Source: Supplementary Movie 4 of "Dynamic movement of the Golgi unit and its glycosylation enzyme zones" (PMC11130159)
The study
The authors use knockin tags and super-resolution microscopy in cultured cells to examine how the Golgi is organised, where glycosylation enzymes sit within it, and how both behave over time.

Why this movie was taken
It is part of the basic description of the Golgi in living cells without nocodazole (no microtubule-depolymerising drug). A human Caco2 cell was electroporated with mNeonGreen-giantin (full-length rat giantin, expressed on top of the cell's own). Giantin is a golgin that the authors use as a marker of the Golgi rim; they call a round to elongated area encircled by giantin a 'Golgi unit'. Single panel, 2D Airyscan confocal imaging, giantin in white. One image per minute at 37 °C; the printed clock runs from 0 to 60 min. Playback 300x real time; scale bar 5 µm. The file has more frames than distinct images, so some repeat. Title text covers part of the opening view. Coloured arrows and arrowheads were added by the authors to point out events.

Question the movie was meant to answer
How do the giantin-outlined structures behave over an hour, in shape, position and relation to one another?

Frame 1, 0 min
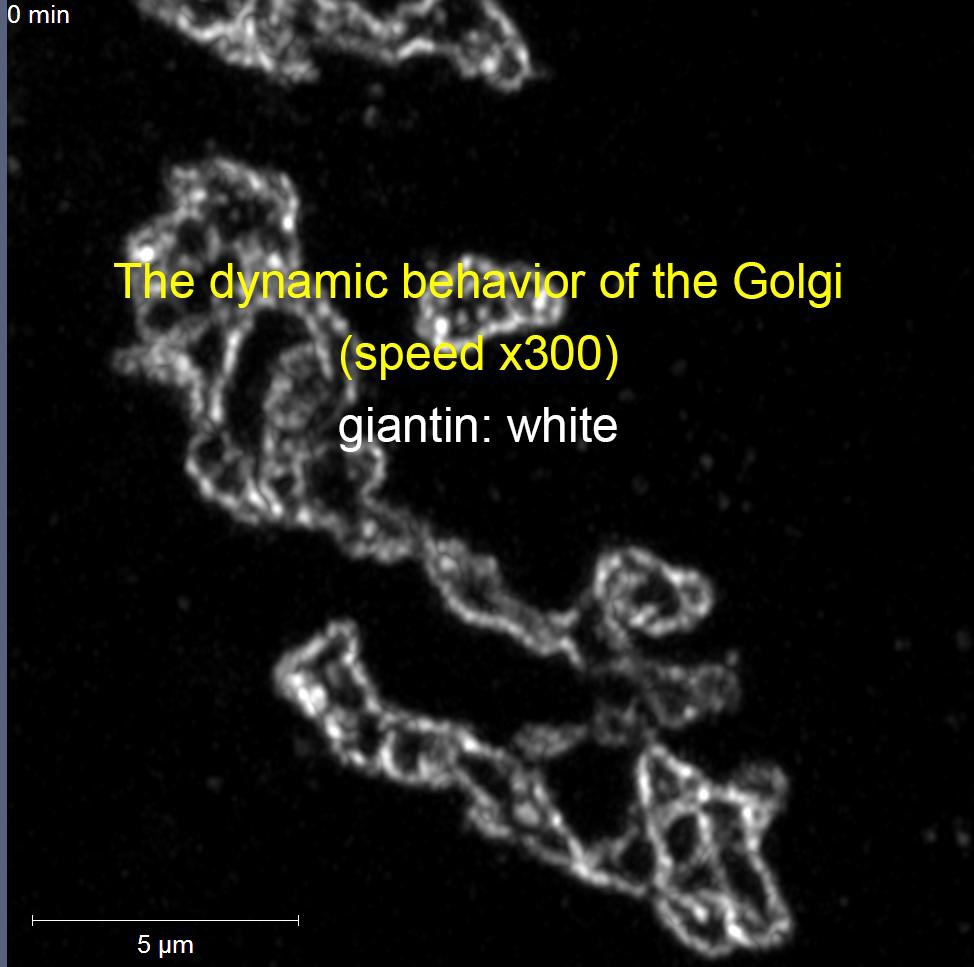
The Golgi of this Caco2 cell is a set of flattened cisternae whose enzymes build glycans on cargo arriving from the ER. Giantin, a long coiled-coil golgin anchored in the membrane by its C-terminal end, concentrates at cisternal rims, so mNeonGreen-giantin traces the edges and leaves the enzyme-rich interior largely dark. In mammalian cells, stacks are generally joined laterally into a ribbon, with microtubules and dynein gathering them and membrane traffic continually exchanging material. Because microtubules are left intact here, the hour of imaging asks whether rim-bounded units are fixed compartments or whether they reshape, move, join and part.

At the outset the Golgi is extended and appears to be in interphase form, not dispersed as in mitosis. Giantin encloses many round to elongated units, roughly 1–3 µm long, which abut in chains and share bright borders. A slender stretch links a large cluster to a looped unit about 2 µm across, while another unit, partly under the title, lies apart with no visible connection. Some may connect outside this optical section. Puncta within several outlines could be rim seen face-on or fenestrations' edges; faint cytoplasmic puncta are probably small carriers. Giantin is added to the endogenous pool, so mild overexpression effects remain possible. Dynamics cannot yet be judged.

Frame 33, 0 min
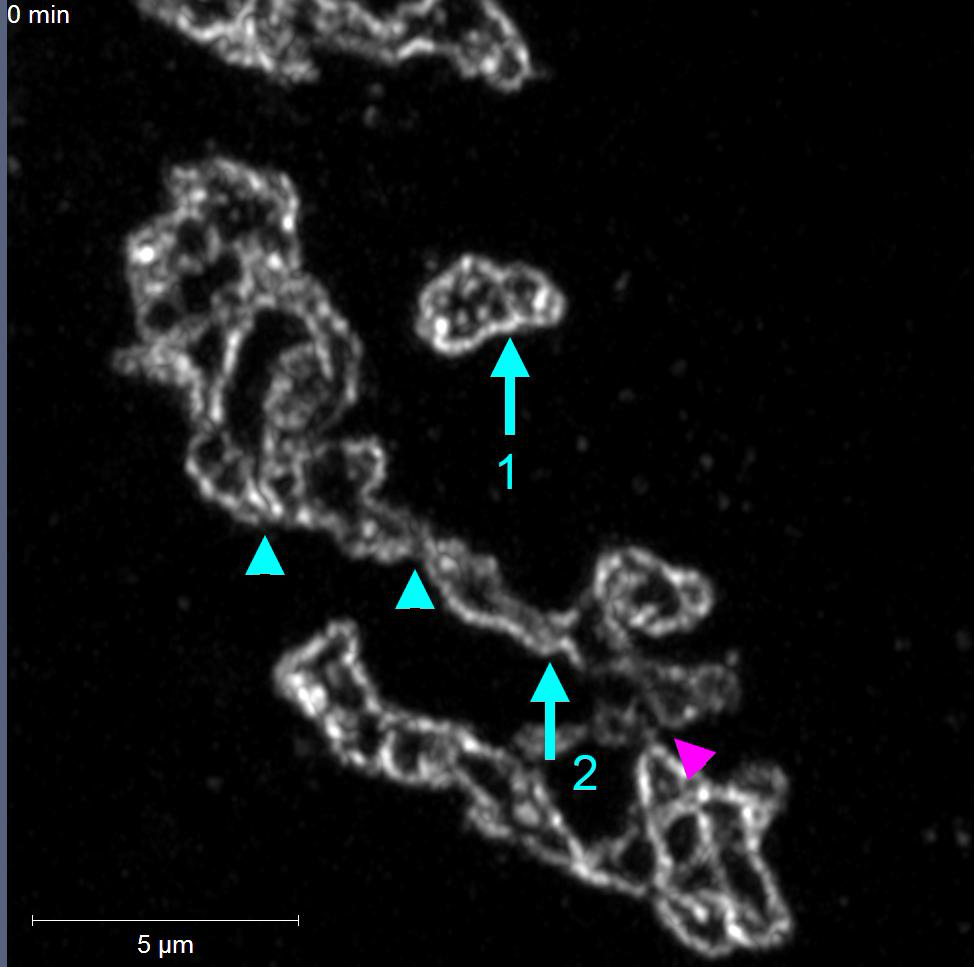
The Golgi has not changed, because this is still the 0 min image; what is new is an unobstructed view and the authors' working model. They distinguish attachment and detachment, where whole units meet or part, from fusion and separation, where a giantin-lined partition between units is lost or formed. Biologically, fusion would merge cisternal membranes and let enzymes mix, whereas attachment might only need tethering by golgins or GRASPs. Giantin alone cannot prove that lumens are continuous.

The isolated unit, about 2.7 µm long, is now seen to be closed and two-lobed, with a giantin line crossing at its waist. The authors mark it as separation site 1; the line could be a partition already in place, or a fold or overlap in this section. They also mark separation at the far end of the slender stretch, detachment at two junctions along the same chain, and attachment where a dim unit nears the pointed tip of the lower cluster. None of these events has happened yet.

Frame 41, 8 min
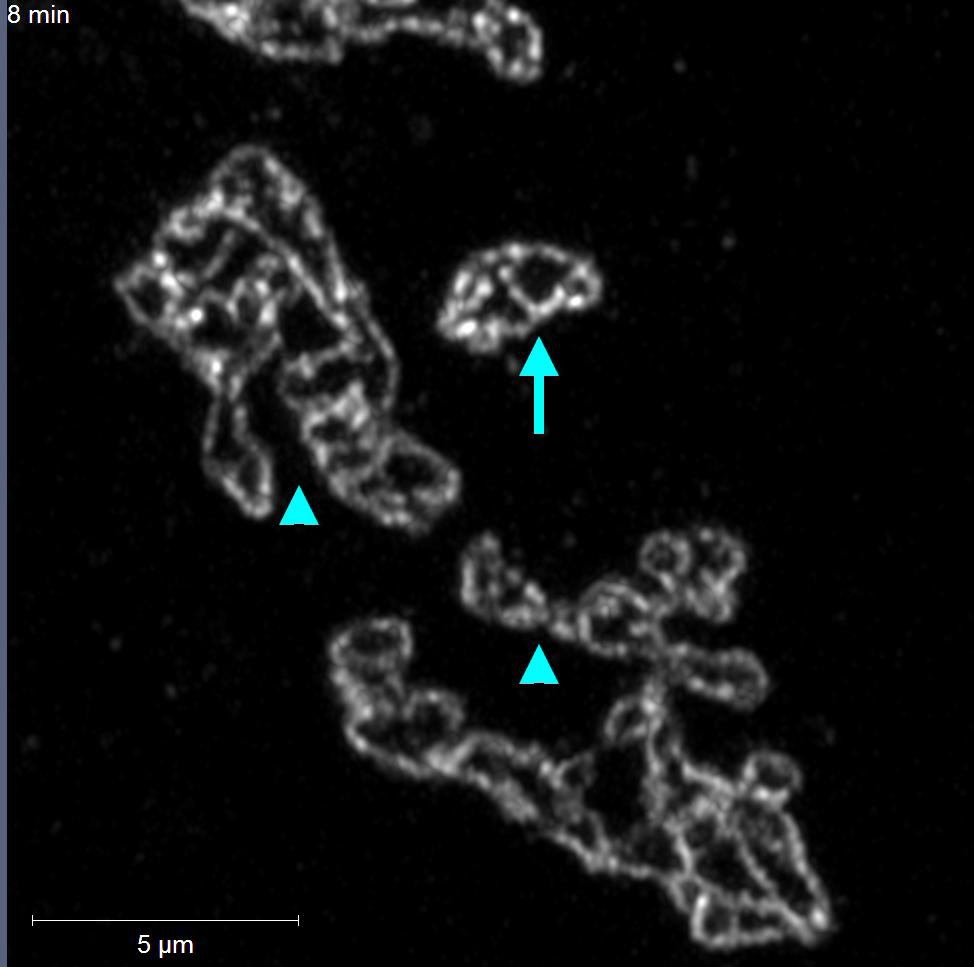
The Golgi has broken one lateral chain and joined another within minutes, so its giantin-bounded units are changing partners rather than staying in a fixed ribbon. Near the upper cluster, a looped arm pulls free of the chain by about 3 min, remaining joined to the cluster by a narrow neck. The chain's next junction thins and parts around 5 min, leaving a gap of roughly 1 µm. Both new ends are rounded and rimmed with giantin, which fits parting between already bounded units better than tearing of an open cisterna, although a link outside this section is possible. Motors on intact microtubules probably supply the pull, as tethers release or thin bridges undergo fission.

At site 2, a narrow waist marks off the slender unit by about 5 min, yet it still touches its neighbour: separation without detachment. Meanwhile the dim unit and lower cluster meet from about 4 min and now share a slender bridge; lumenal fusion is not shown. The isolated unit bends and its internal partition becomes clearer, but its lobes remain together.

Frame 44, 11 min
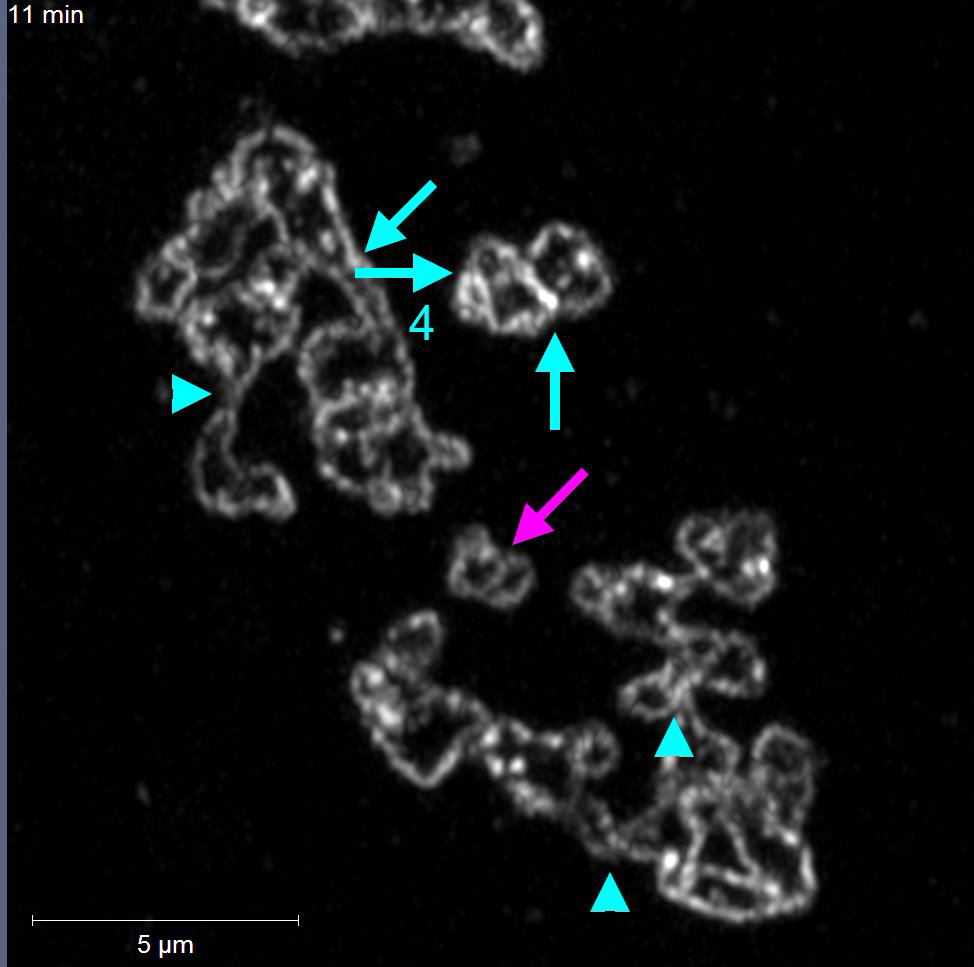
The Golgi is now dividing units and releasing one from its chain, while a recent contact holds. The isolated unit stretches into a bent rod at 9 min, pinches at its middle by 10 min, and by 11 min is two rounded, giantin-lined lobes pressed together at a bright shared border. This supports a true partition over a passing fold: separation without detachment. A further line now crosses one lobe, which the authors mark as a new separation site.

At site 2, separation proceeds to detachment. The slender unit's link to its neighbour breaks by 9 min, about four minutes after its waist formed, and the gap widens from about 0.3 to 0.5 µm, consistent with a released tether or a thin bridge being cut. The freed unit is two-lobed at 11 min, and the authors mark it for fusion.

The dim unit's bridge to the lower cluster still holds, with a small loop hanging from it, although the authors now mark detachment there. Meanwhile the looped arm's neck narrows from two resolvable edges to a thread, probably stretched by motors, but still holds. The junction between the lower cluster and its long chain is also thin, though not visibly broken. Giantin remains at rims throughout, so units divide and part without losing their edge organisation.

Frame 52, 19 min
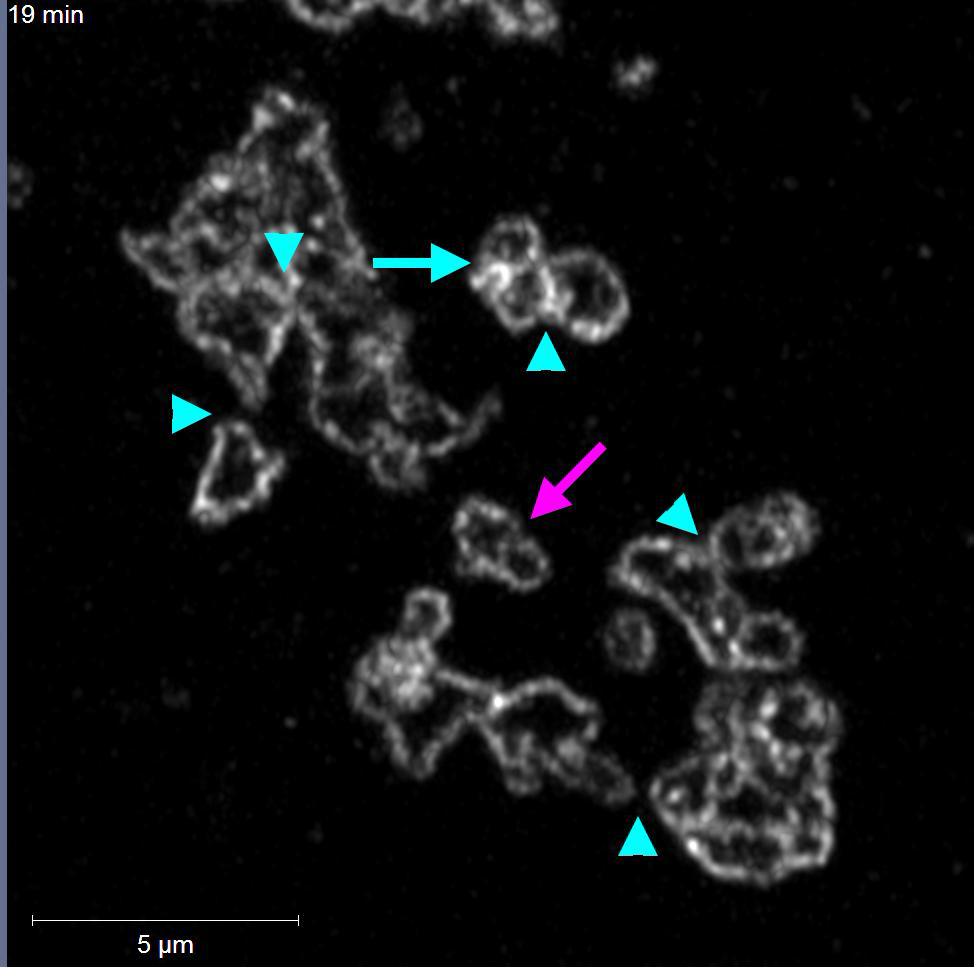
The Golgi is now mostly breaking lateral links, releasing closed units from its chains. Two junctions near the lower cluster hold through 14 min and part by 15 min. The long chain comes off the large cluster, the gap growing from about 0.1 to 0.3 µm by 18 min, and the small loop on the bridge below the right-hand group rounds into a free, giantin-rimmed unit about 1.2 µm across. The right-hand group itself still abuts the large cluster, though their contact is faint by 19 min. The looped arm's thread outlasts the 15 min breaks, giving way near 18–19 min and leaving a compact, closed outline. Slow thinning followed by loss within about a minute suggests stretching and then scission of a narrow bridge, though a thread too dim or out of section could persist.

In the isolated unit, one lobe becomes a smooth ring while the other subdivides: by 19 min a small rimmed lobe sits on a larger one across a bright partition. Three lobes are now outlined, all still touching, which supports renewed separation. The freed slender unit keeps two lobes with a giantin line between them, so the fusion marked there has not yet happened.

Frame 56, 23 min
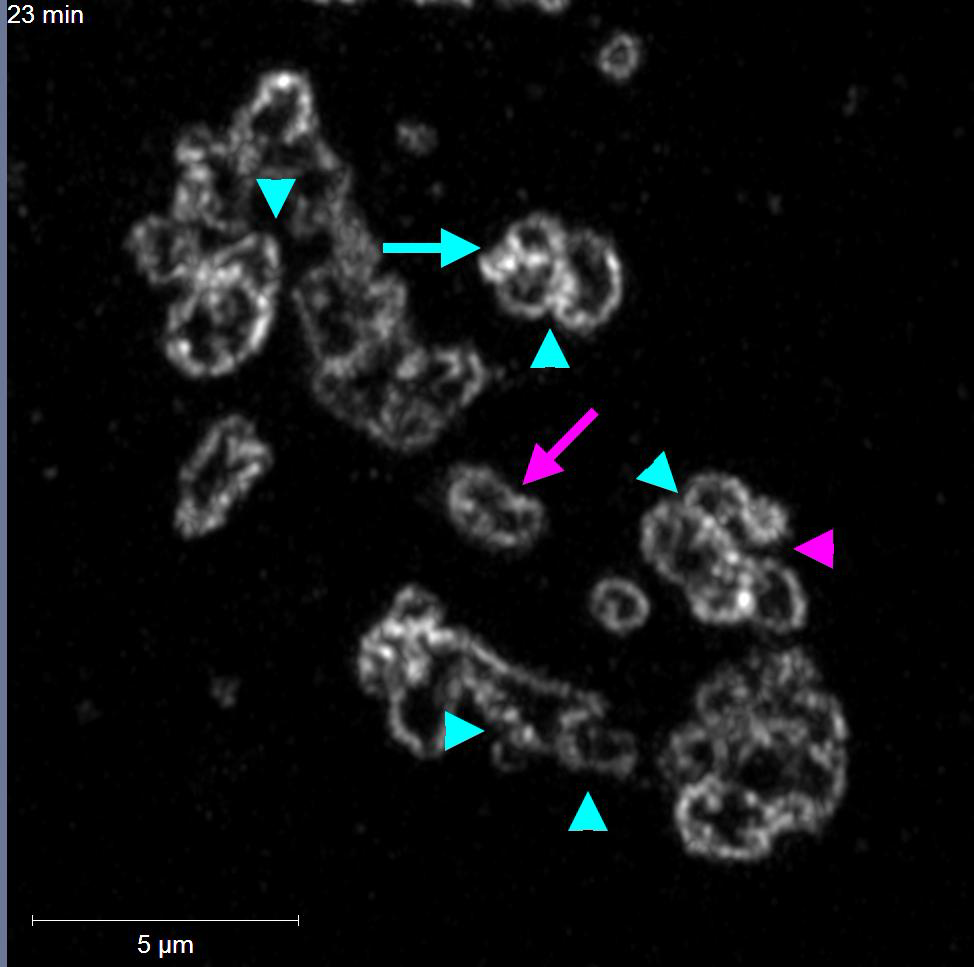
The Golgi is now fusing as well as dividing. In the freed slender unit, the giantin line between the two lobes is distinct at 20 min, patchy at 21 and lost by 22 min; by 23 min one bean-shaped rim surrounds a mostly open interior, with a notch where the waist was. The membranes at the partition probably merged, and giantin moved to the shared edge. Rotation of the unit could also hide a partition, and lumenal mixing is untested.

Detachment continues elsewhere. The right-hand group comes clear of the large cluster by 20 min, ending a contact made at about 5 min, so an attachment can last roughly a quarter of an hour and still reverse. In the upper cluster, the lower lobe rounds into two rimmed units sharing a bright border. It parts from the neighbouring chain along its flank by 20–21 min and at the marked junction by 22–23 min, though it still touches small units on its other side. In the long lower chain, the terminal unit gains a clearer outline but remains joined.

The right-hand group folds compactly between 22 and 23 min, bringing two of its units closer at a marked attachment site, where a gap remains. The neck there is still uncut, and the divided isolated unit repacks without coming apart, so separation need not lead promptly to detachment.

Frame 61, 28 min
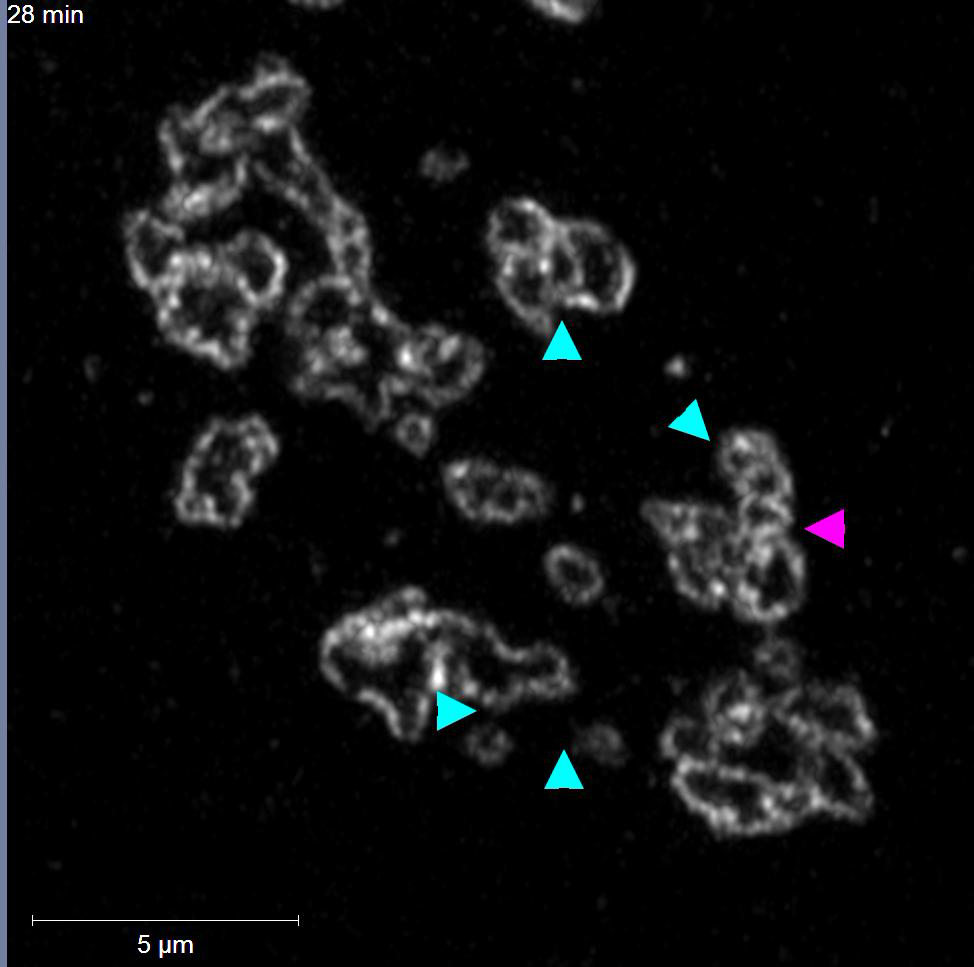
The Golgi is again swapping lateral partners, now within one small group. In the right-hand group, the end unit swings off its old neighbour: the neck at the detachment site opens over 24–26 min, while its other end closes the gap to the next unit. The two touch by about 27 min and at 28 min form a continuous file, still crossed by giantin lines, so this is attachment without evidence of fusion. Motor-driven swivelling with golgin tethering is a plausible cause.

The long lower chain sheds two units. Its terminal unit dims and draws out, hangs by a faint strand at 26 min, and is separate by 27 min; a small ring beside it also comes free. Their dimness suggests they partly left the optical section, so hidden links remain possible.

The formerly isolated unit still shows three rimmed lobes, now around a Y-shaped junction at 26–27 min, so its second separation persists without breakage. The slender unit keeps one outer rim, clearly open at 25 min, which supports fusion, though internal puncta reappear by 28 min.

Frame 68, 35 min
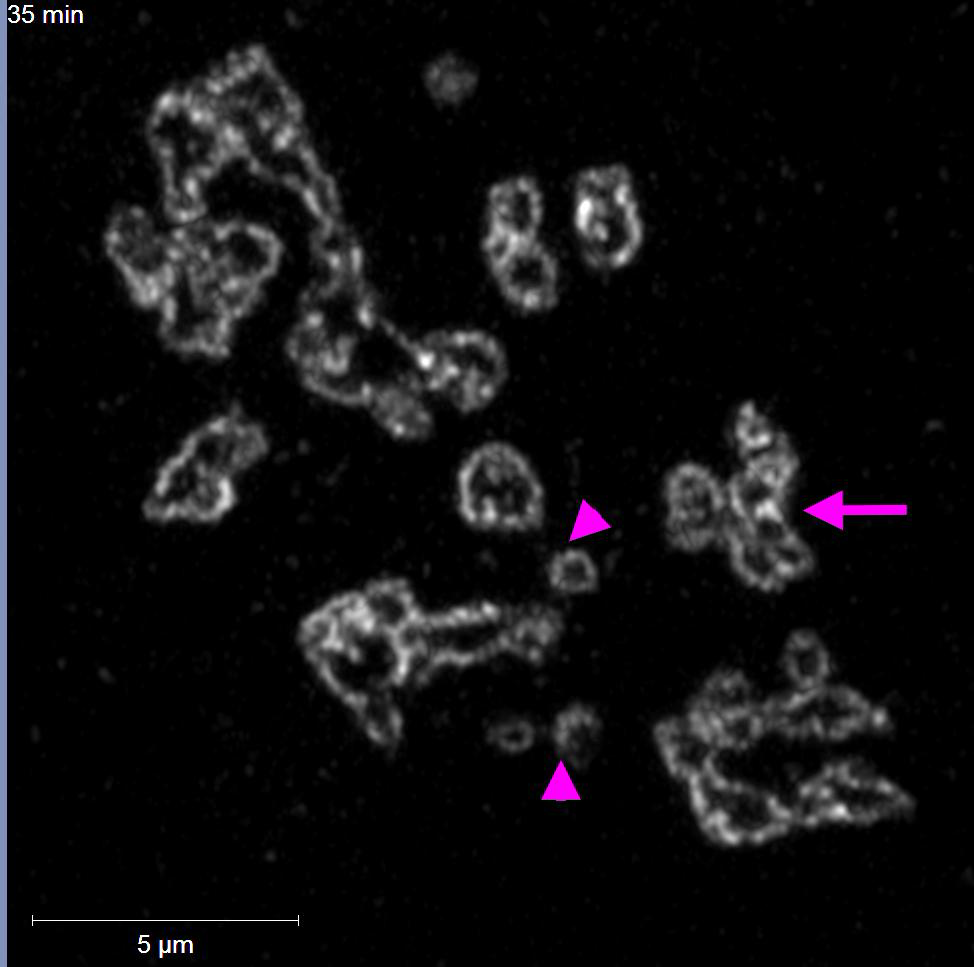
The Golgi has now completed the step from separation to detachment in the isolated unit: it formed two partitions earlier, and one becomes a break. Its larger lobe peels off by about 30 min, a clear gap shows by 32 min, and the pair then sits about 0.5 µm from the freed lobe. The remaining two lobes stay joined in a figure-of-eight, so a partition can precede breakage by minutes or persist without it. Each product keeps a closed giantin rim.

The slender unit rounds into an open ring by 32 min and stays unpartitioned, strengthening the fusion reading despite scattered internal puncta. In the right-hand group, the authors mark fusion within the new file from 32 min, but bright lines still cross it, so I would not call that merger complete; a side unit there becomes a distinct oval, with little or no gap to the file.

The large cluster below opens into two arms. Two small shed units approach to about 0.4 µm. The ring freed at 15 min now lies between the slender unit and the long chain's arm; the authors mark attachment on its slender-unit side, but neither contact is established.

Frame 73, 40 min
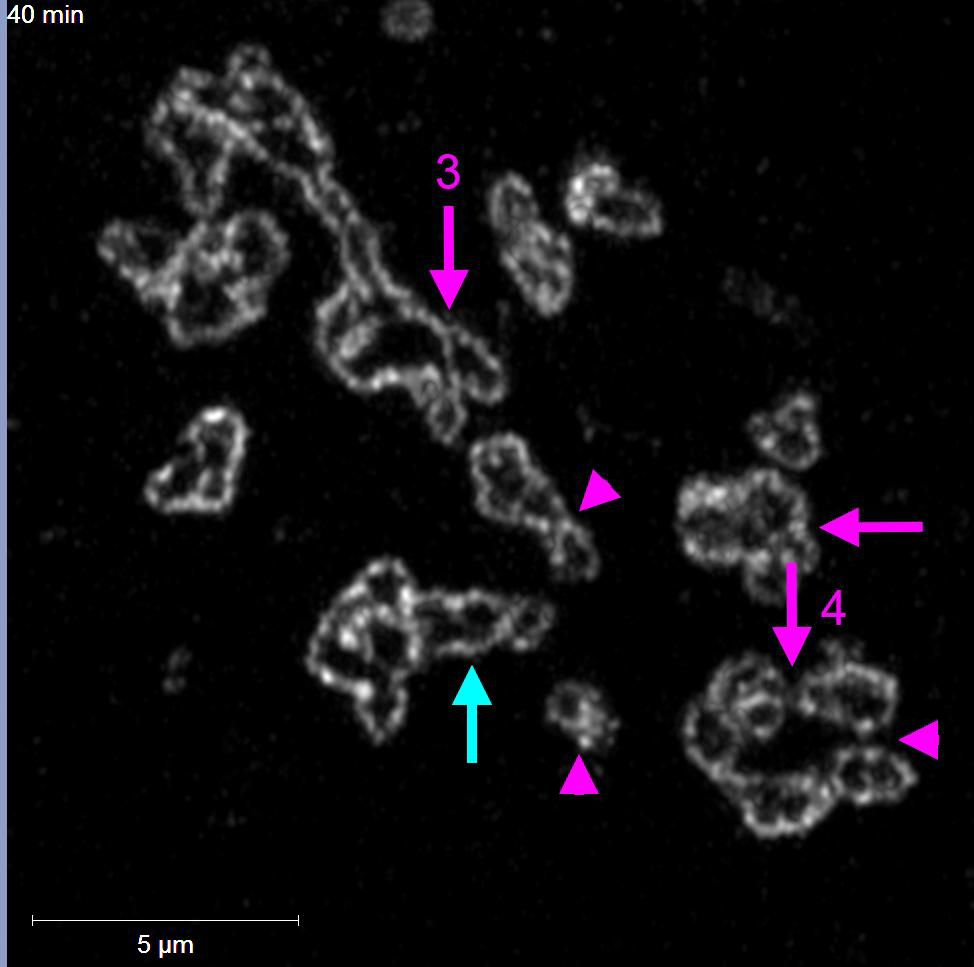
The Golgi has shifted toward attachment: units shed earlier are finding new partners. The slender unit extends a faint strand toward the small free ring by 36 min, then elongates and joins it through a narrow neck by 38 min, which still holds at 40 min. Such a strand could be a tubule that is captured and then shortened, probably with help from motors and tethers. The two small shed units meet at about 37 min and become one compact, mottled body, though overlap could mimic fusion.

In the right-hand group, the side unit presses into the file, and by 40 min the borders between them are less distinct within a broad shared outline. This favours fusion more than before, but internal lines remain. Its end unit meanwhile rounds up and nearly parts.

The large cluster's arms curl until their tips almost touch. At newly marked fusion sites 3 and 4, a giantin partition and a dark notch, respectively, still divide the units.

